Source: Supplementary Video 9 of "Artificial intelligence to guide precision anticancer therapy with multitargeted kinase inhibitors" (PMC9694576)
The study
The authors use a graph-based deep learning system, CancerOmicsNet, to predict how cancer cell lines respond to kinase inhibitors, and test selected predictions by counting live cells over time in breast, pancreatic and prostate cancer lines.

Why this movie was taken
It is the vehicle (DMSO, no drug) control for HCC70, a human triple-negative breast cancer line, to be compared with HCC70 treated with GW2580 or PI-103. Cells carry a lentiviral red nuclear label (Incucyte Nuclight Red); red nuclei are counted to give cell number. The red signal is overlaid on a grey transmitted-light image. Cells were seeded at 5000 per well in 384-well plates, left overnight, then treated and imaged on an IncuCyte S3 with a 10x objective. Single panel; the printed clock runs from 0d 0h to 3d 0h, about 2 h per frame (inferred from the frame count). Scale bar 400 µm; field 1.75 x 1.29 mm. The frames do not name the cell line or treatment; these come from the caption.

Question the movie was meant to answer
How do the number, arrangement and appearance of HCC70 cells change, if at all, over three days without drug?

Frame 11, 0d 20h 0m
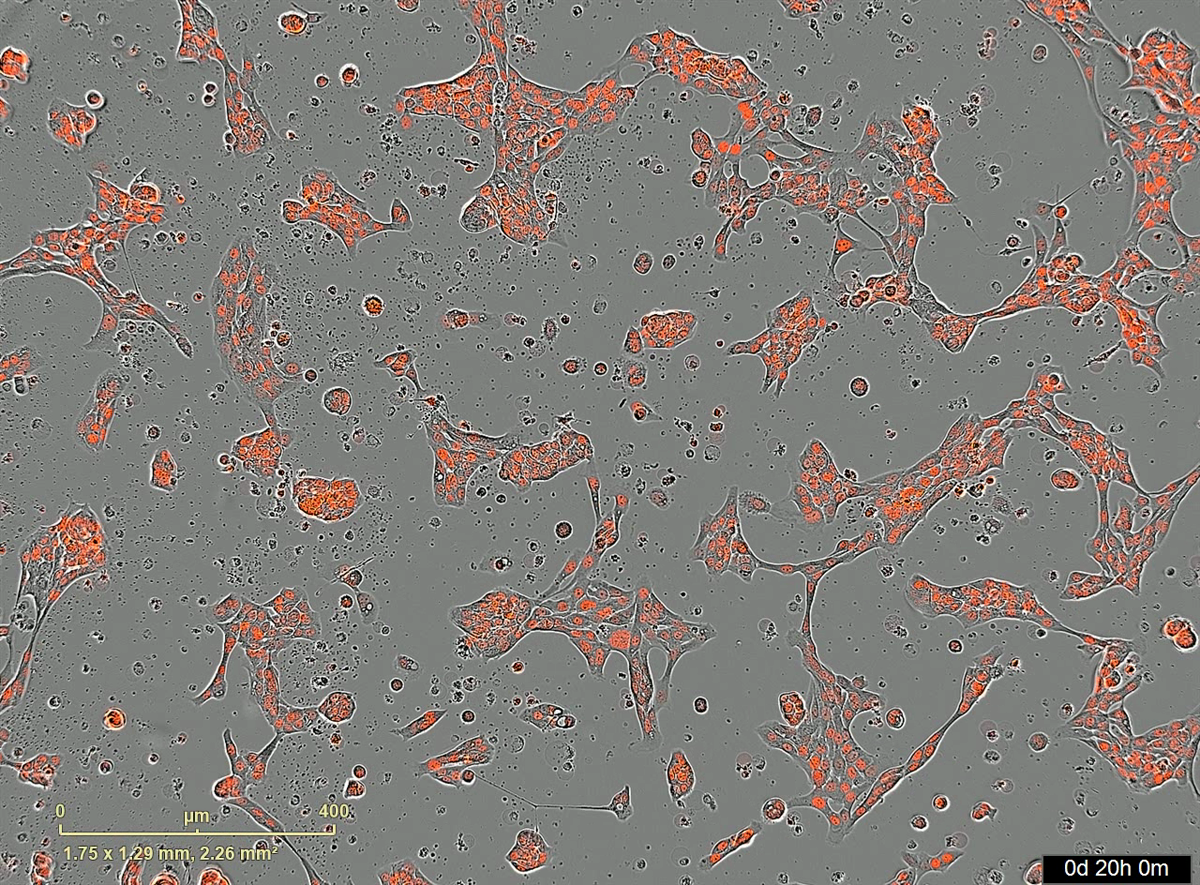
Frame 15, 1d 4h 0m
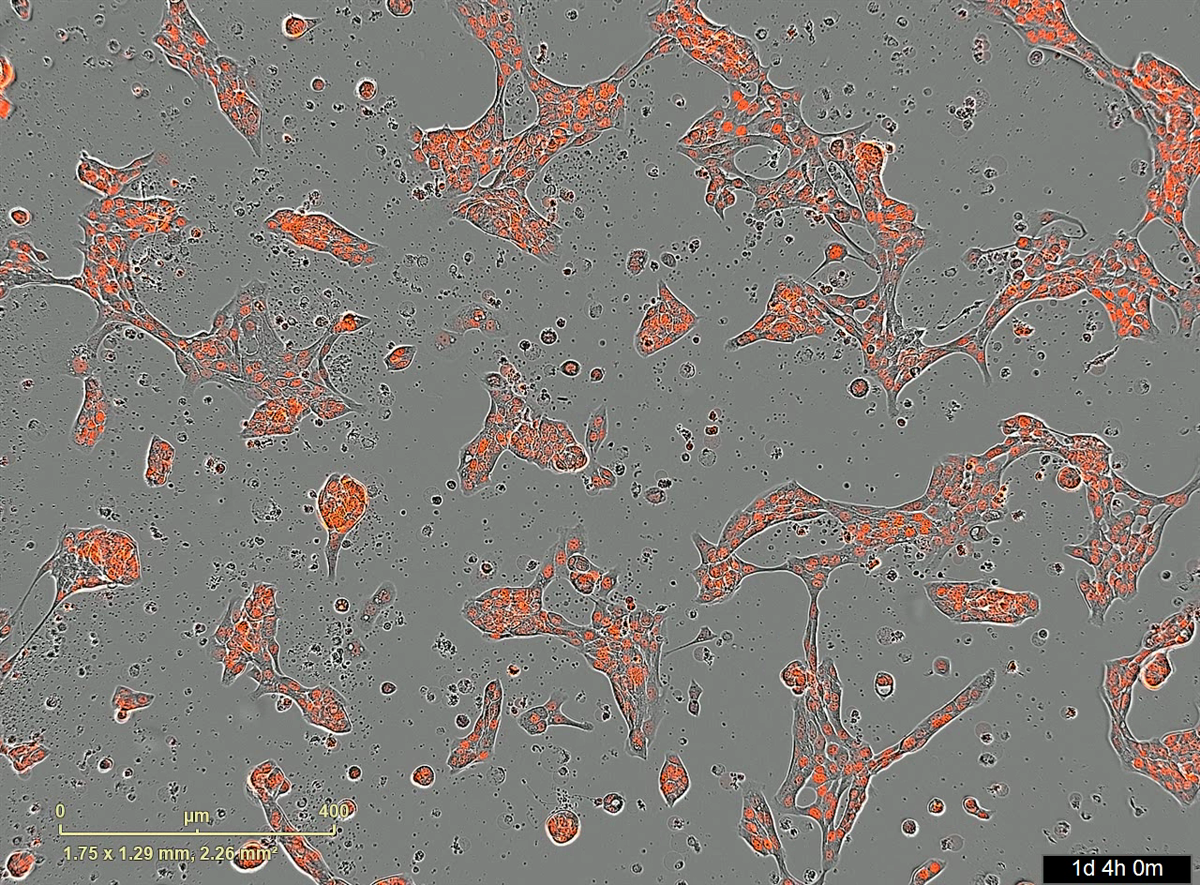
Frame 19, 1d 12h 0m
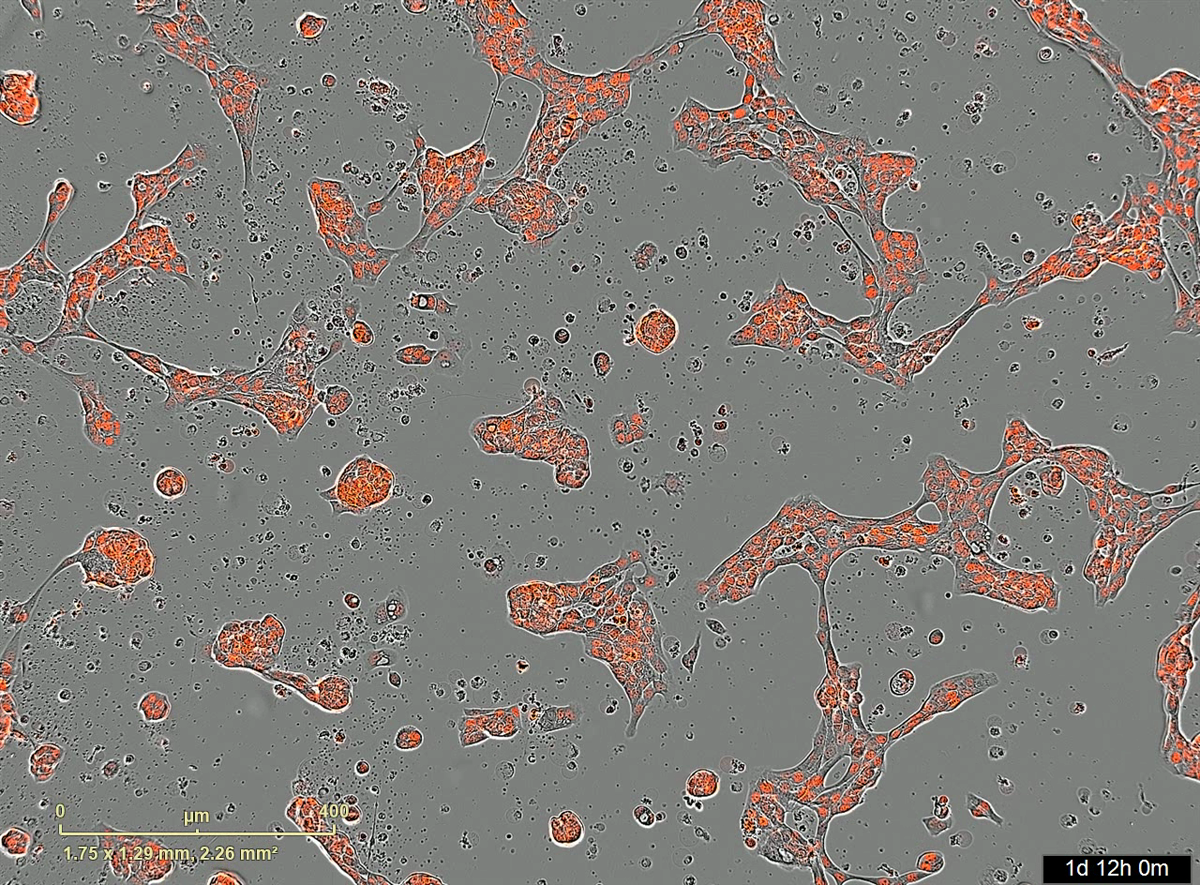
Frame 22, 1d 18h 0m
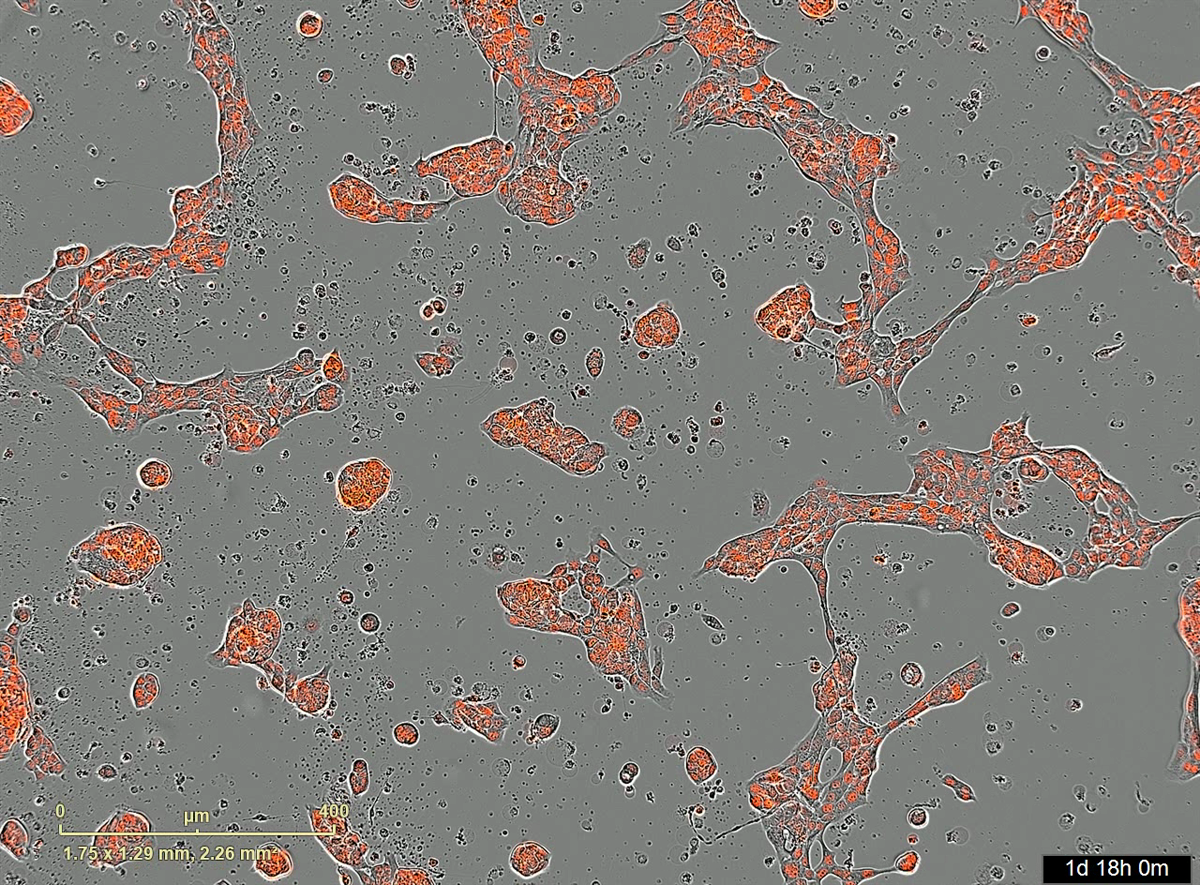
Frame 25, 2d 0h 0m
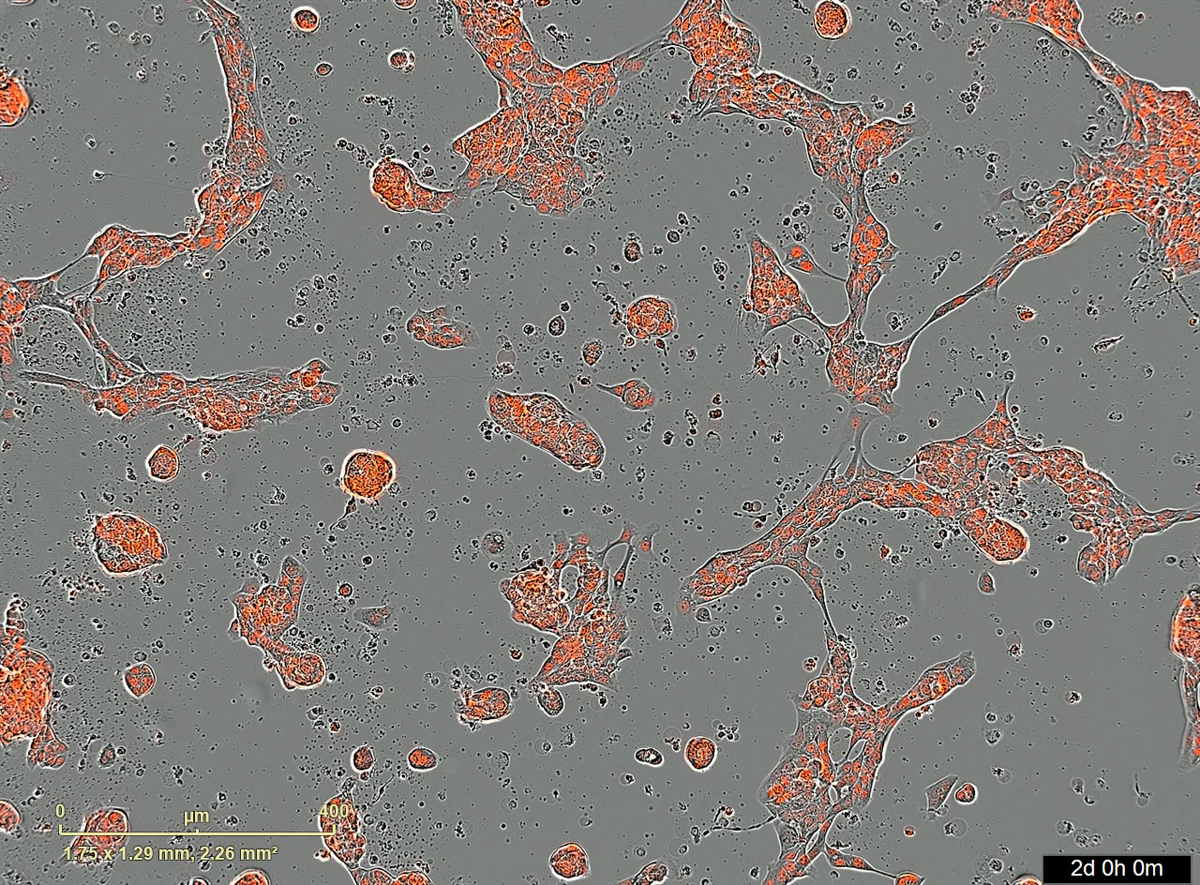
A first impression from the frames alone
Untreated population gives up plastic while its nuclear label rises, resembling wetting followed by active dewetting. Cells first spread and join into flat sheets (to about 14-20 h). They then contract into cords, hubs and near-spherical clumps, leaving wide bare areas. The notes report labelled nuclear area rising about 1.7-fold, yet cell-covered surface appears not to rise and probably falls after the first day. Growing epithelial cells with free space would usually enlarge their islands. In other epithelia, contractility and cadherin adhesion that overcome substrate traction can make a sheet dewet. Slow matrix or junction maturation, or medium change, are alternatives. This would make confluence a misleading readout even in the vehicle control.

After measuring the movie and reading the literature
Untreated breast cancer cells spread, then draw together
In the one film of untreated HCC70 breast cancer cells, the cells spread and join into thin sheets during the first day and then draw together into thicker cords and a few balls, so the covered area levels off while its outer edge shortens by 43 percent.

The decisive tests of active dewetting (force, junctions, myosin, height, replicate DMSO wells) cannot be made on these files, and the one that can, a fall in covered area, is not met in the main movie.

What is seen is a clear change of arrangement. In the single HCC70 vehicle film, scattered cells and small islands spread and link over roughly 8-16 h, then draw into cords, hubs and a few balls. One clump, chosen by eye, was followed: it joins neighbours at 6-10 h, a side piece pulls away on a thinning bridge, and the rest becomes a compact ball by 24 h that stays round to 3 d. It is not typical: 3 of 15 measured objects are round at the end, and this ball re-grows after 26 h.

Two numbers in the first note fail. Covered area rises from 12% to 17% in 20 h and then stays at 17-18% (f8-f37 ratio 1.07, interval 0.86-1.28). Two wider masks fall, largely because they add a constant rim to an edge that shrinks 43%. The 1.7-fold label rise appears at one colour threshold only; summed red rises 15% after 20 h. Against dewetting, the area held in large islands rises 1.30-fold from f8 while small objects disappear, so part of the edge loss is loss or absorption of small objects.

Edge loss occurs in 2 of 2 HCC70 films that form sheets. In the drugged one, GW2580, edge falls 56% and area ratio is 0.81, with an interval (0.62-1.02) that includes no change. HCC70 with PI-103 forms no network. Panc 04.03 in DMSO fills its field, so the mask can detect spreading (0.068 to 0.54), and DU 145 in DMSO stays near-confluent. Panc 04.03 with PP1 compacts by eye.

Cohesion outdoing adhesion to plastic is the best reading; merging without raised tension, poor attachment and stacked division remain open.

The passages and Figs 5-7 examined do not describe this. Active dewetting of breast epithelium after RAS induction is published, as are both end shapes of HCC70 in separate cultures. What is left as new is a time course in one DMSO well: a new case of a known kind, useful mainly as a caution that this control changes form with time. Whether clumping biases the authors' nuclear counts is untested.

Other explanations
1) Migration, merging and edge smoothing without raised tension (about 35%). For: objects merge, area holds as edge falls, large-object area rises. Against: one followed sheet rounds up, and bridges straighten and thin.
2) Weak or deteriorating adhesion as the trigger (about 30%, compatible with the main account). For: many round cells and much debris at t=0. Against: vigorous spreading comes first; Panc 04.03 spreads to fill the field in the same assay.
3) Stacked division in islands that do not spread (about 25% as a contributor). For: red sum +15% after f11, tracked ball grows after f14. Against: the sheet-to-ball change takes about 18 h, with no rise in the box's red sum.
4) Loss of small objects by death or detachment explaining part of the edge fall (about 30% as a contributor). For: small-object area 0.036 to 0.0095. Against: large-object area rises, so some were absorbed. Individual fates were not tracked.
5) Medium or DMSO addition as the trigger (about 15%); no unhandled well exists.
6) Focus, overlay or segmentation artefact: likely for the claimed area fall and the 1.7-fold label rise; below 3% for the shape change.

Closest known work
Nearest: PMC8514103 (opened at passages): HRAS or KRAS induction makes confined MCF10A monolayers on 12 kPa gels go from sheet to 3D aggregate by 'active dewetting', with traction maps and block by ROCK or myosin inhibition. It cites earlier work in which E-cadherin overexpression set cancer-cell monolayers up for dewetting. Same: sheet then compact mass. Differs: induced oncogene, soft gel, confined islands.
PMC5817938 (opened at passages): HCC70 flat with close contacts on a rigid substrate, compact spheroids in Geltrex. Same line, both end shapes, in separate conditions without time-lapse.
PMC5340403 (opened at passages): liver organoid assembly set by cohesion versus substrate adhesion. Same principle, different cells.
Abstracts only: PMC8786814 (traction versus contractility model), PMC7081039 (stem-cell spheroids on culture plastic), PMC12442610 and PMC11908352 (active wetting of breast spheroids).
The original 'active wetting' paper was not returned by the searches and was not read.
Left as new: only the time course of HCC70, carrying a nuclear label but no drug or added matrix, passing from sheets to cords on ordinary plastic, in one DMSO well (and one drugged well).

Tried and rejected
Texture-only mask (counts debris, 0.45-0.53). Geodesic background mask (failed in debris, 0.006-0.53 depending on threshold and frame). Forest and watershed masks (margin-biased, so their area falls are not taken at face value). First watershed run printed nothing; the rerun covered all chosen main frames but GW2580 only to f12. Nuclear peak counting is unreliable in thick clumps. Counts of round objects were sparse and not monotonic. Searches for a confluence-count mismatch and for matrix-free compaction on plastic gave no closer paper. Rejected claims: net fall in covered area in the DMSO movie; a 1.7-fold label rise.

